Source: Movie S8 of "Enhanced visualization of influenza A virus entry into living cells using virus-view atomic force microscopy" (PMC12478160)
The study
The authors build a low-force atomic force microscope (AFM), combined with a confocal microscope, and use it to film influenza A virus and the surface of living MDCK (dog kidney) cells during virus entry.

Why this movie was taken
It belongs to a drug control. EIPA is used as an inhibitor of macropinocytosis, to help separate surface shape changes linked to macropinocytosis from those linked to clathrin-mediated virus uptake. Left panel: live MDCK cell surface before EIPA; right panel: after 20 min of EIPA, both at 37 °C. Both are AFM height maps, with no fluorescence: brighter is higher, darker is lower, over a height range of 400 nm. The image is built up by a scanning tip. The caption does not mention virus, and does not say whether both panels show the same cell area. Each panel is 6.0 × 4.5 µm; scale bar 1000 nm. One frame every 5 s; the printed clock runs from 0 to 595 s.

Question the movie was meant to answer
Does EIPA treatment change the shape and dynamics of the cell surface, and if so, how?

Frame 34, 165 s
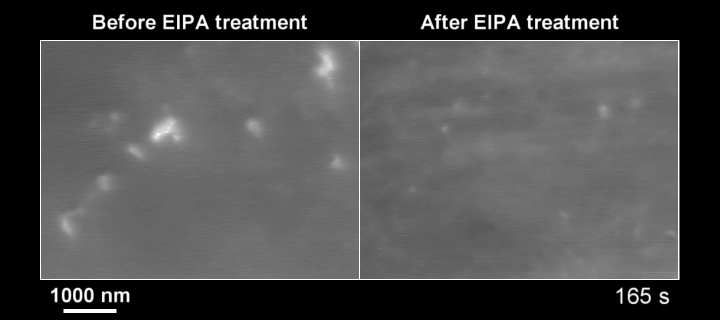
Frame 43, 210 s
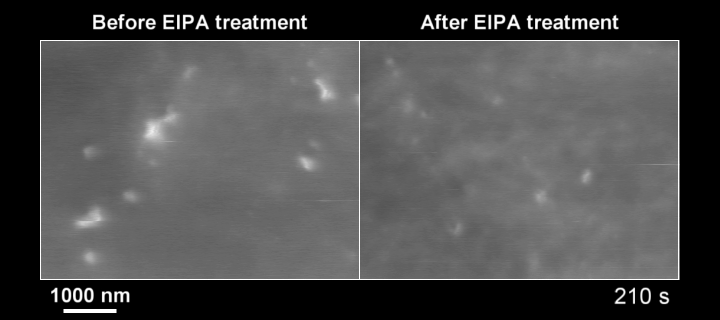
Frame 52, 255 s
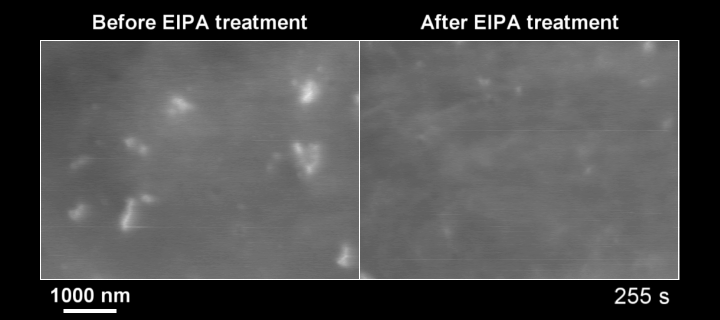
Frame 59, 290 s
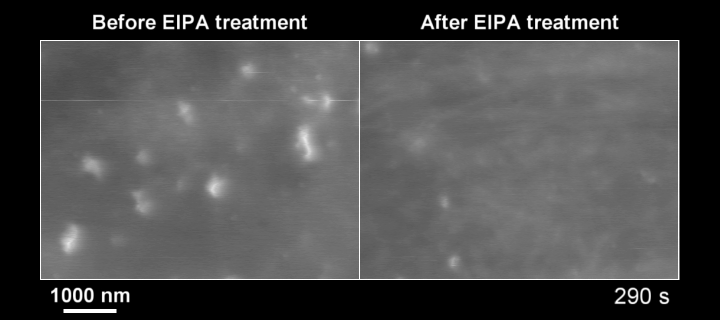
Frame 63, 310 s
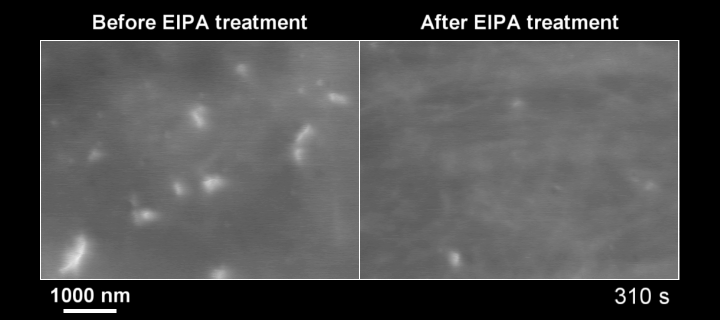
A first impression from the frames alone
Two separate protrusions approach each other steadily for about two minutes, then meet. Seen: by eye on the contact sheets, the two stand roughly 1.9 µm apart at 165 s, 1.5 µm at 200 s, 1.2 µm at 235 s and 0.8 µm at 285 s, where they form a touching zigzag. That is about 9 nm/s with hardly any reversal, although both change shape throughout. The notes follow their shapes (V, arch, zigzag) but not this convergence. Uniform stage drift cannot change their spacing, and protrusions at lower left do not follow the same path. Known: in other epithelia, microvilli move by actin treadmilling and cluster through adhesion. Inference: a contracting cortical link, directed treadmilling or membrane flow may bring sites together, so that large 'ruffles' are partly assembled from moving protrusions.

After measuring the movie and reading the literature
Two surface bumps converge, brush past, then separate
In one pair on one untreated dog kidney cell, two surface bumps closed from about 1.9 to 0.8 µm in two minutes, brushed past and parted again; chance wandering can account for how close they came, though the unusual steadiness of their approach is not fully explained.

What is untested comes first. Cause cannot be tested here: the movie has no actin or myosin label and no perturbation other than EIPA, whose panel has no testable pair. I also ran no planted-attraction control, so a weak attraction could be missed. And one measurement goes against my reading: so steady a closure appears in only 0.2-7% of simulated movies with randomised headings.

The observation is real, for one pair on one untreated cell. Two protrusions can be followed without a change of identity. Their centres are 1.85 µm apart at 165 s, 1.50 at 200 s, 1.22 at 235 s and 0.83 at 285 s, with 23 of 24 steps closing at about 7-8.5 nm/s. Approach began earlier, from 2.5 µm. Drift is present but does not explain it: after local correction the upper one moves 0.39 µm and the lower 0.63 µm towards each other.

'Meet' needs trimming. At closest approach the outlines are about 150 nm apart, with a 37 nm bridge between peaks of 116 and 143 nm. Within 15 s they are 1.1 µm apart; the lower later breaks up. No larger ruffle is built by this pair.

A pull between them is not supported, nor excluded. Surface texture along their axis changes by only +45 or -43 nm against about 1 µm of approach, although regions slide sideways by about 300 nm. Their step fluctuations correlate at +0.36 (n = 24), neither opposed nor clearly independent. AFM sees height only, so a deeper link remains possible.

Chance is sufficient for the distance closed: closures this large occur in 53-83% of simulated movies. Of 22 near pairs, 3 close and 9 open by at least 900 nm in 120 s. The excess of openings (P = 0.043) and separation below 0.8 µm mean that protrusions are not strictly independent, but the departure is away from attraction. An equally steady closure or opening occurs in 9-29% of simulated movies, and this pair was chosen after looking.

In S1 one pair closes 895 nm in 60 s, all 6 steps closing, but 2 of 76 pairs close against 5 of 76 that open; S4 is uninformative. 

The paper describes the protrusions as dynamic and actin-rich and shows EIPA reducing ruffling; the text passages, Fig. S1 and Fig. S14 do not track pairs. Chance ruffle collisions are described in macrophages. What is left as new is one tracked close pass on an MDCK cell.

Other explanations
1. A contracting link or mutual pull (about 12%). For: unusually steady closing, both partners moving inward; the upper-to-middle texture shortened by 43 nm. Against: that is about 4% of the approach, and the upper-to-lower texture lengthened by 45 nm; fluctuations correlate +0.36, not negative as an equal and opposite pull would give; in frames 49-55, the part measured, any bridge is at most 5 nm high, rising to 37 nm only at closest approach; they then separate. Decisive tests (F-actin and myosin II label, blebbistatin, cutting) cannot be run on this movie.
2. Membrane or cortical flow (about 5%). For: the texture does move differently sideways between regions by about 300 nm. Against: it does not converge along the pair axis.
3. Attraction or clustering that builds ruffles (about 5%). Against: no distance-dependent approach and no merger in this pair. Low power. Merging elsewhere in the movie was not counted.
4. Drift or scan distortion (under 2%). Common drift cannot change spacing and was measured.
5. Identity switching (under 2%). Against: continuous tracks. Shape change adds about 40 nm rms per step, not a 1 µm trend.
Directed treadmilling in each protrusion separately is compatible with the favoured reading and untested.

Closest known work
Nearest paper opened: PMC8355319, light-sheet imaging of macrophages. Most macropinosomes (about 88% of those quantified) form when extending ruffles collide non-specifically with nearby membrane or ruffles, more often where ruffles are dense. Same: neighbouring ruffles meeting without a special geometry. Differs: macrophages, larger ruffles, sealing into vesicles. Left as new: only a tracked pair distance and speed for ~100 nm-high protrusions on one MDCK cell, without merger.
PMC4348644 (opened): AFM of COS-7 and HeLa cells; ruffles and protrusion movement, and homogeneous flow at about 14.7 nm/s in HeLa. Similar speed scale, but common flow, not a pair approach.
PMC13200699 (opened at selected passages): microvillus birth at clathrin pits; it cites Meenderink et al. 2019 (PMC6736749, not opened, title only): actin dynamics drive microvillar motility and clustering. That is a lead for the closest kind; details unchecked.
PMC5054848: abstract opening only.

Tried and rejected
Drift; contraction of the surface texture along the pair axis; identity switching; opposed pulling by step correlation (+0.36); attraction by distance bin; threshold dependence (which makes the steadiness P vary from 0.2 to 7.4%); S1, S4 and EIPA panel. The focal-track exclusion in a check removed only one of the two tracks and then stopped with an index error; the whole-movie null in checks replaced it. All nulls use tracks from this same movie and include the focal pair. Not run: planted-attraction control, perturbation or labelled-actin tests, a count of mergers.

